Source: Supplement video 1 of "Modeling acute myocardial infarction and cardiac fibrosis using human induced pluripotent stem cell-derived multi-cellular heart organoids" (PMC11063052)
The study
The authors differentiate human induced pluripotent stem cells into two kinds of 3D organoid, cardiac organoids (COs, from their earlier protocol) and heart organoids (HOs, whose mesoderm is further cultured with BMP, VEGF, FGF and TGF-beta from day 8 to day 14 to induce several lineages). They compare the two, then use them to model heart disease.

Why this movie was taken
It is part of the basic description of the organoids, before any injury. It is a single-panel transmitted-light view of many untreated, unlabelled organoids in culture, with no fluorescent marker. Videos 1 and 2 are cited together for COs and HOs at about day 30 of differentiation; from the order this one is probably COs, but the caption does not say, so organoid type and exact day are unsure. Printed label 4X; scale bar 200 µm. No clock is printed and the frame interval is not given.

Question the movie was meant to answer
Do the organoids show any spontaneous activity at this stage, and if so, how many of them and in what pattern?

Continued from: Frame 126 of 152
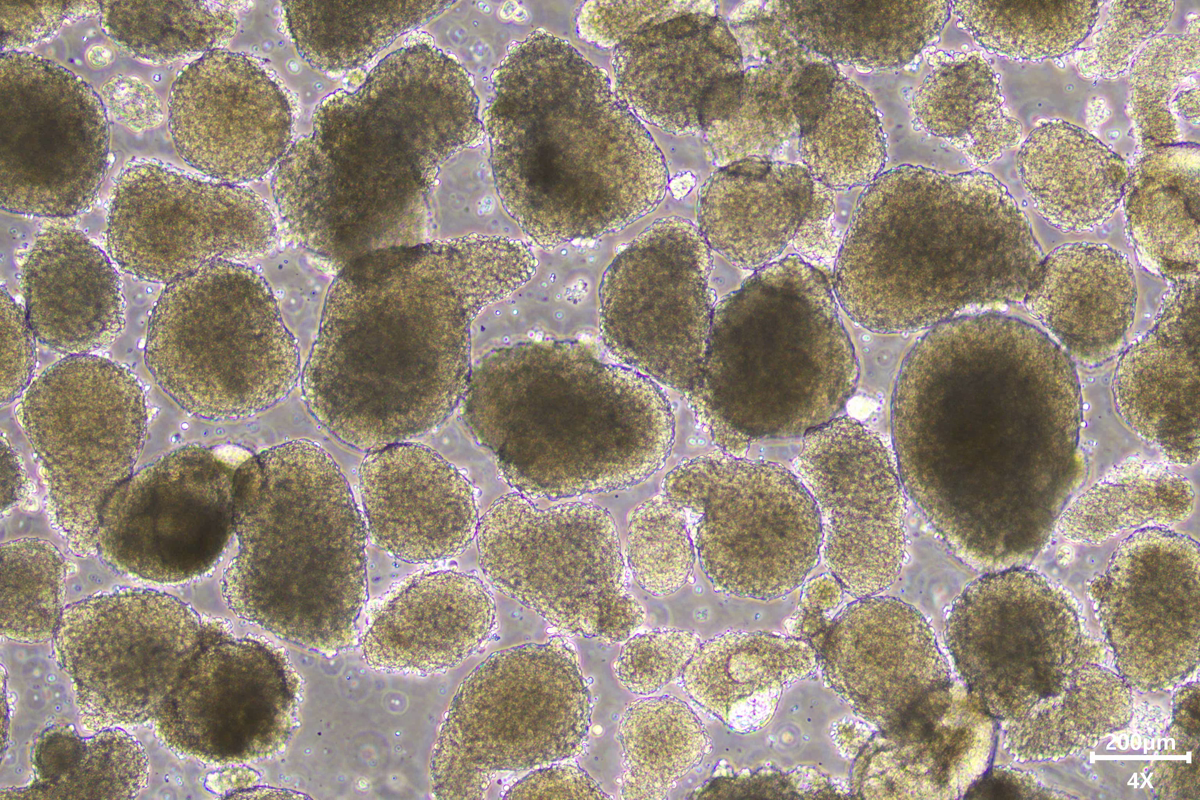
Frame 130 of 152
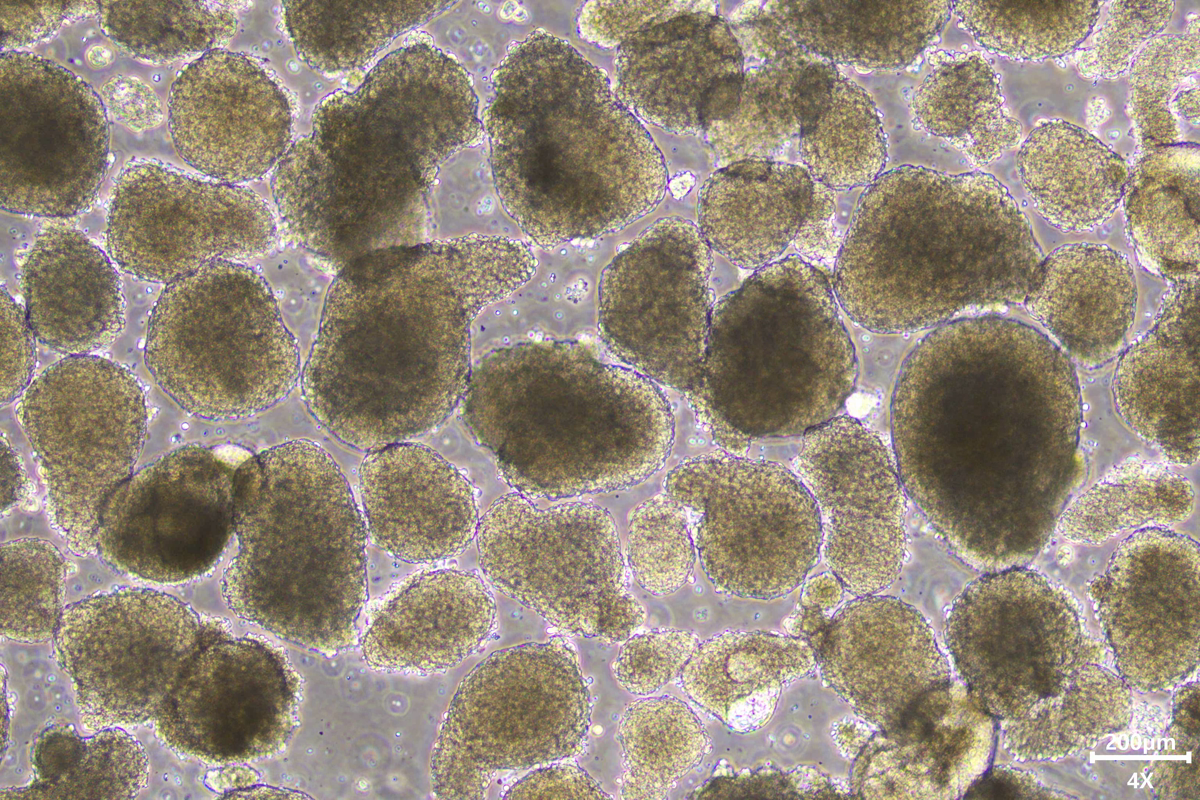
The dense and half-moon organoids beat together for the third time, reaching half of their displacement at frames 127 and 128, and the bright body is carried nearly 6 µm again. All three of their beats have been shared to within a frame, which makes coincidence unlikely. The interval is only about 36 frames, against 80 before, so their pacemaker is irregular or some of its impulses fail.

The largest organoid relaxes meanwhile, half recovered by 128. Its top drawing away from its neighbour is this return and not a fresh shortening, and the round organoid at its tip follows it back.

The pale-and-dense pair is at the peak of its fifth beat, and the hooked organoid contracts from about 126. By 129 to 130 the rounded organoid beside the one with a cavity starts its second contraction, pulling that hollow neighbour with it. The crowding of so many onsets is striking, but they are spread over several frames and involve organoids that had been out of step before.

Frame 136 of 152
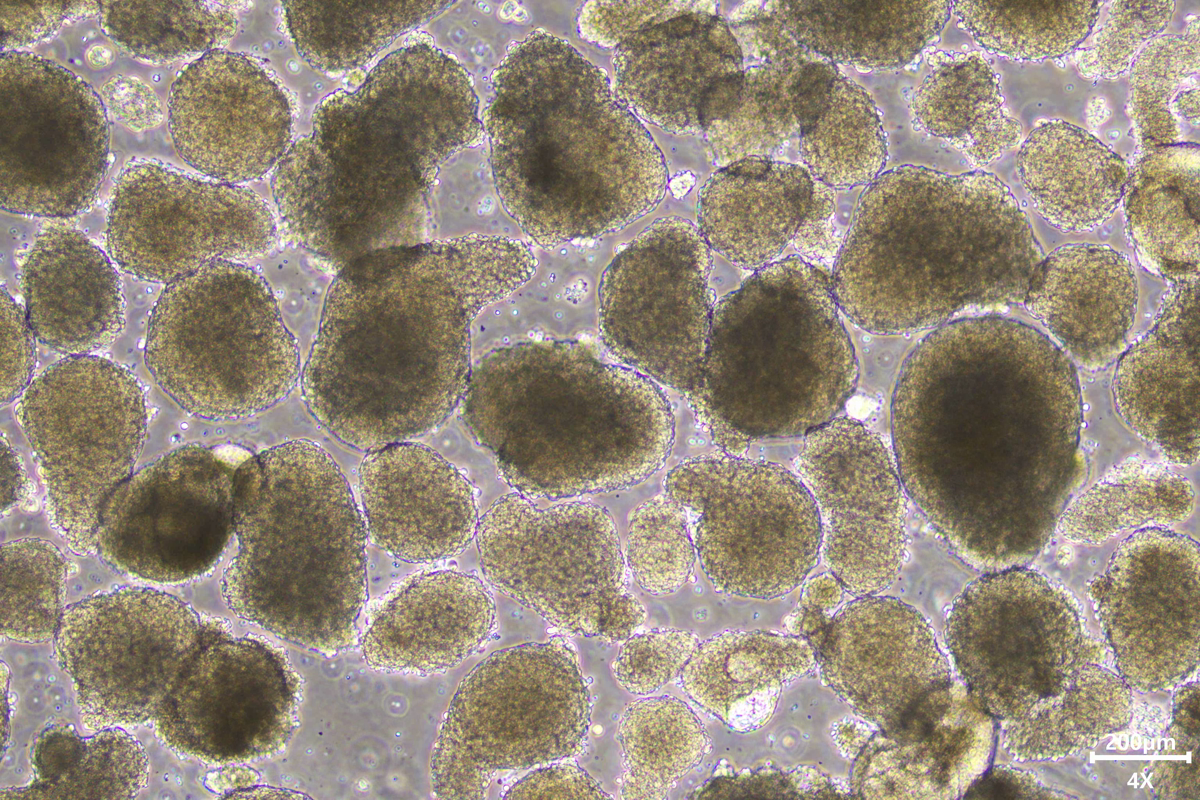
The trapezoid-shaped organoid contracts at frame 132 for the second time, 104 frames after its first, with almost the same size of shape change. Such a long but faithfully repeated cycle would be read as inactivity in any shorter recording.

The rounded organoid and its hollow neighbour stay contracted for most of the interval, longer than in their earlier beat. The bean-shaped organoid, lying beyond that rounded one, has been shoved toward the dense organoid by about 2 µm and falls back by 135. Its ends move together, so it is mostly being pushed, and the fading crease probably reflects that squeeze and not its own shortening.

The dense organoid is half relaxed by 131 and the half-moon by 133, in the same order as before. At 135 to 136 the small round and pear-shaped organoids begin another shared beat. The largest organoid is back at rest.

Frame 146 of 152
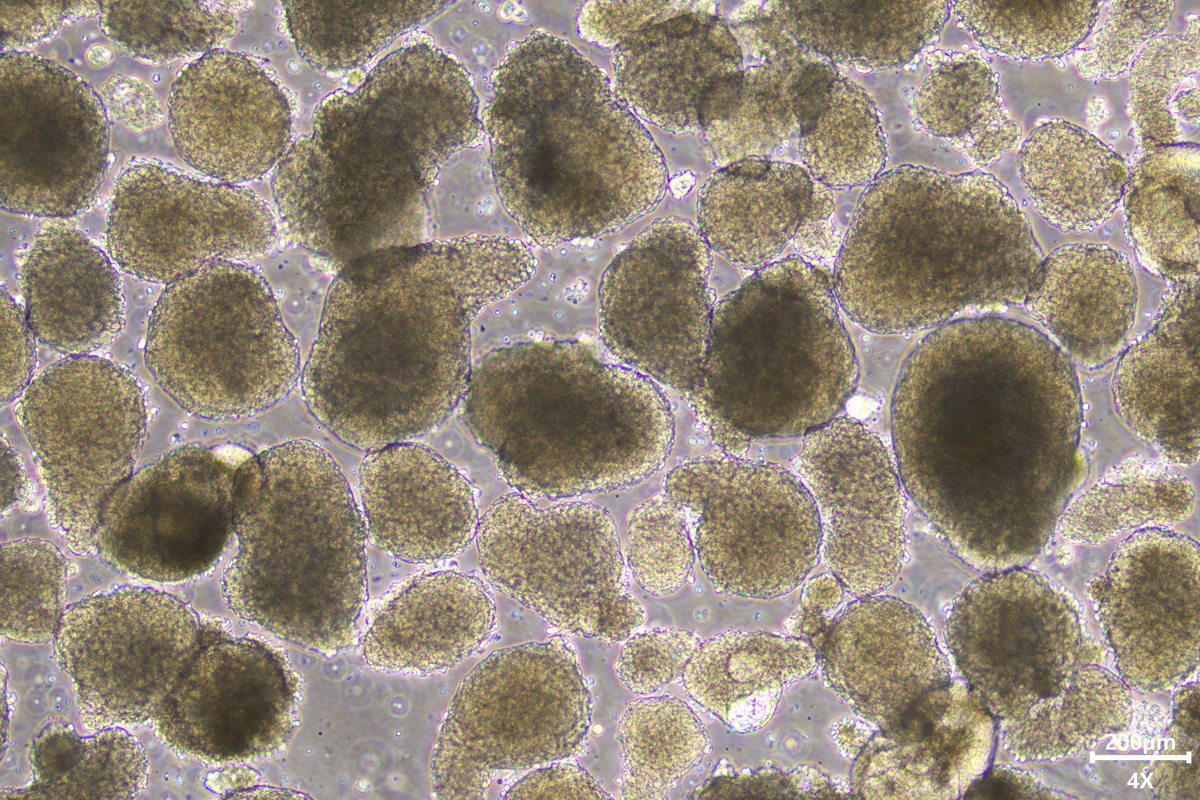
The pear-shaped organoid and the small round one at its tip carry through their second closely shared beat, about 36 frames after the first, and relax by about 141 to 142. The largest organoid beside them again does not contract. The pear and the small round organoid are thus linked in this beat and in the one near 100, while their tie to the largest is weak or only mechanical.

The rounded organoid and its hollow neighbour let go early in the interval, and the bean-shaped organoid stays within about a micrometre of its resting place, with no beat of its own.

The dense organoid cut off by the field edge stays silent. It had fired at intervals of 34 and 38 frames, so a next beat was due near 130 and did not come. Pacemaking there has paused or slowed, or conduction has failed. At the end the ovoid organoid by the widest gap, and the round organoid at the largest one's tip with its pale partner, start new beats.

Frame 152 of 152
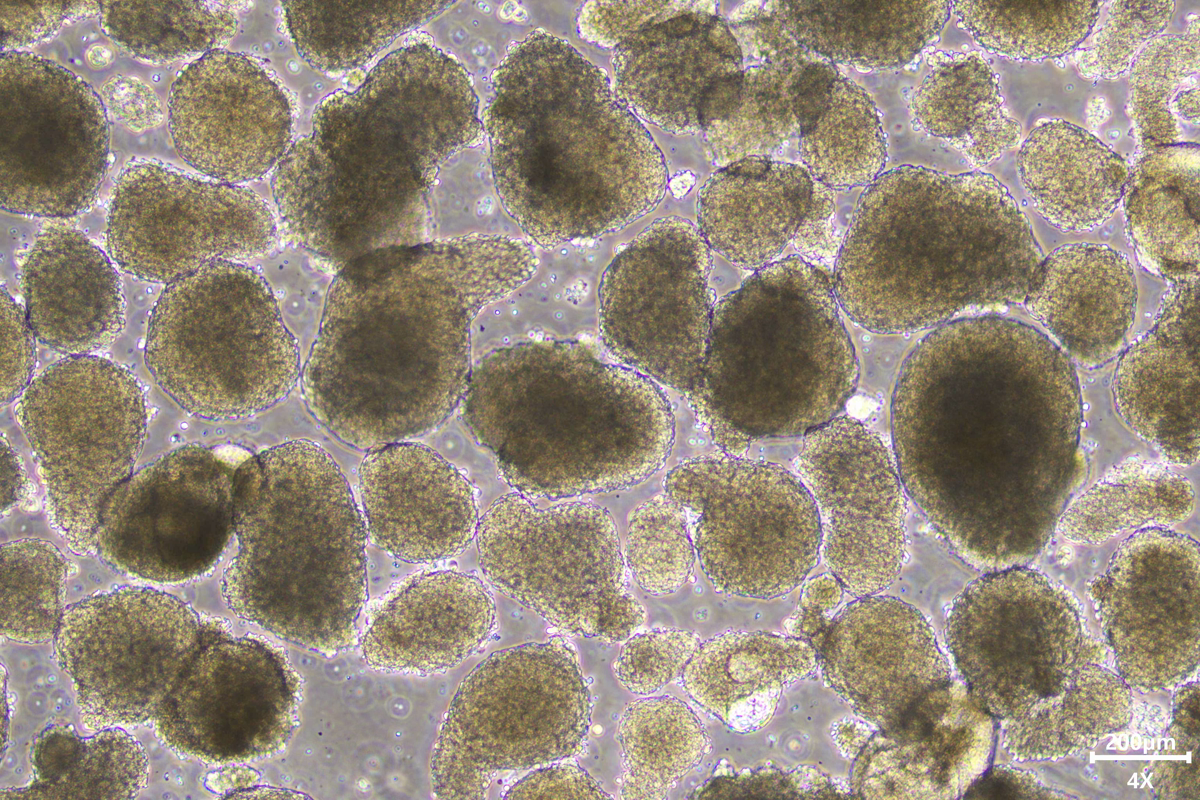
The movie ends with beats still under way. The round organoid at the largest one's narrow end and its pale partner contract for the fourth time from 146 to about 150, after intervals of roughly 48, 29 and 34 frames, while the largest stays at rest. The ovoid organoid by the widest gap holds its third contraction and starts to relax. In the last frame the side-arm organoid's arm moves outward again, about 108 frames after its first beat began, so that single excursion is on its way to being repeated.

At least 20 of roughly 50 organoids in view have now moved sharply and returned two or more times, and a few others did so once. Movements are only about 2 to 6 µm on bodies of 150 to 500 µm, which is why they are hard to see by eye. Probably the muscle is a minority of the tissue or is constrained by its thickness. Each organoid or small group keeps its own interval, and no beat crosses the whole dish.

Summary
These stem-cell-derived cardiac organoids beat spontaneously. From other work, the automaticity of such cardiomyocytes comes from coupled calcium and membrane clocks (PMC13466060); calcium then drives actin-myosin shortening, and gap junctions recruit neighbours.

Across 152 frames, organoid after organoid jumps by about 2 to 6 µm within a frame or two, holds for a few frames, relaxes more slowly and later repeats the same movement. Fast onset and slower release fit muscle, not rocking or noise, and between beats the same tissue is still. Margins often bulge while an organoid is active, probably because shortening in one direction displaces tissue in another. Soft neighbours, such as the bean-shaped organoid, and a small bright body are carried along passively. Electrical and calcium activity themselves are invisible here.

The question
Yes, the organoids are spontaneously active. At least 20 of roughly 50 in view beat two or more times, and several others once; the exact number is uncertain because some movements are pushes from neighbours. The pattern is local and asynchronous. The overlapping pale-and-dense pair is the most regular, with five beats about 29 to 30 frames apart (near 7, 36, 65, 95 and 126). The dense organoid at the field edge beats near 19, 53 and 92 and then misses. The dense and half-moon organoids beat together near 11, 91 and 127. The largest contracts near 26 and 121, besides a beat already under way at the start, and the trapezoid-shaped one near 28 and 132. No beat spreads over the whole dish. Because the frame interval is unknown, these cannot be turned into beats per minute, and an organoid still for 152 frames may only be slow.

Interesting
First, contact couples some organoids and not others. The dense and half-moon organoids share all three beats to within a frame, whereas the round organoid at the largest one's tip beats four times (near 35, 83, 112 and 146) without the largest responding. Electrical junctions could explain the shared beats, but spheroids can also synchronise through mechanical coupling alone (PMC8313529). Confidence is high for the timing and low for the mechanism. Pacing one partner during voltage imaging, with connexin-43 staining and a gap-junction blocker, would separate them.

Second, the comma-shaped organoid leads the round one it touches by three to four frames (near 30 and 55), and on the third occasion (near 80) the round one moves only weakly. This resembles delayed conduction that then fails at a poor junction. Two independent pacemakers could give the same order by chance. Confidence is moderate for the lag and low for conduction; calcium imaging of both over many beats would test it.

Third, rhythms differ greatly between organoids in the same medium, from about 30 frames to more than 100, and some pause. Different shares of pacemaker-like cells, size or local stretch could each be responsible. Confidence in the spread is high. A longer recording with a known frame rate, followed by staining each tracked organoid for HCN4 and cardiac troponin, would show whether pacemaker content predicts rate.

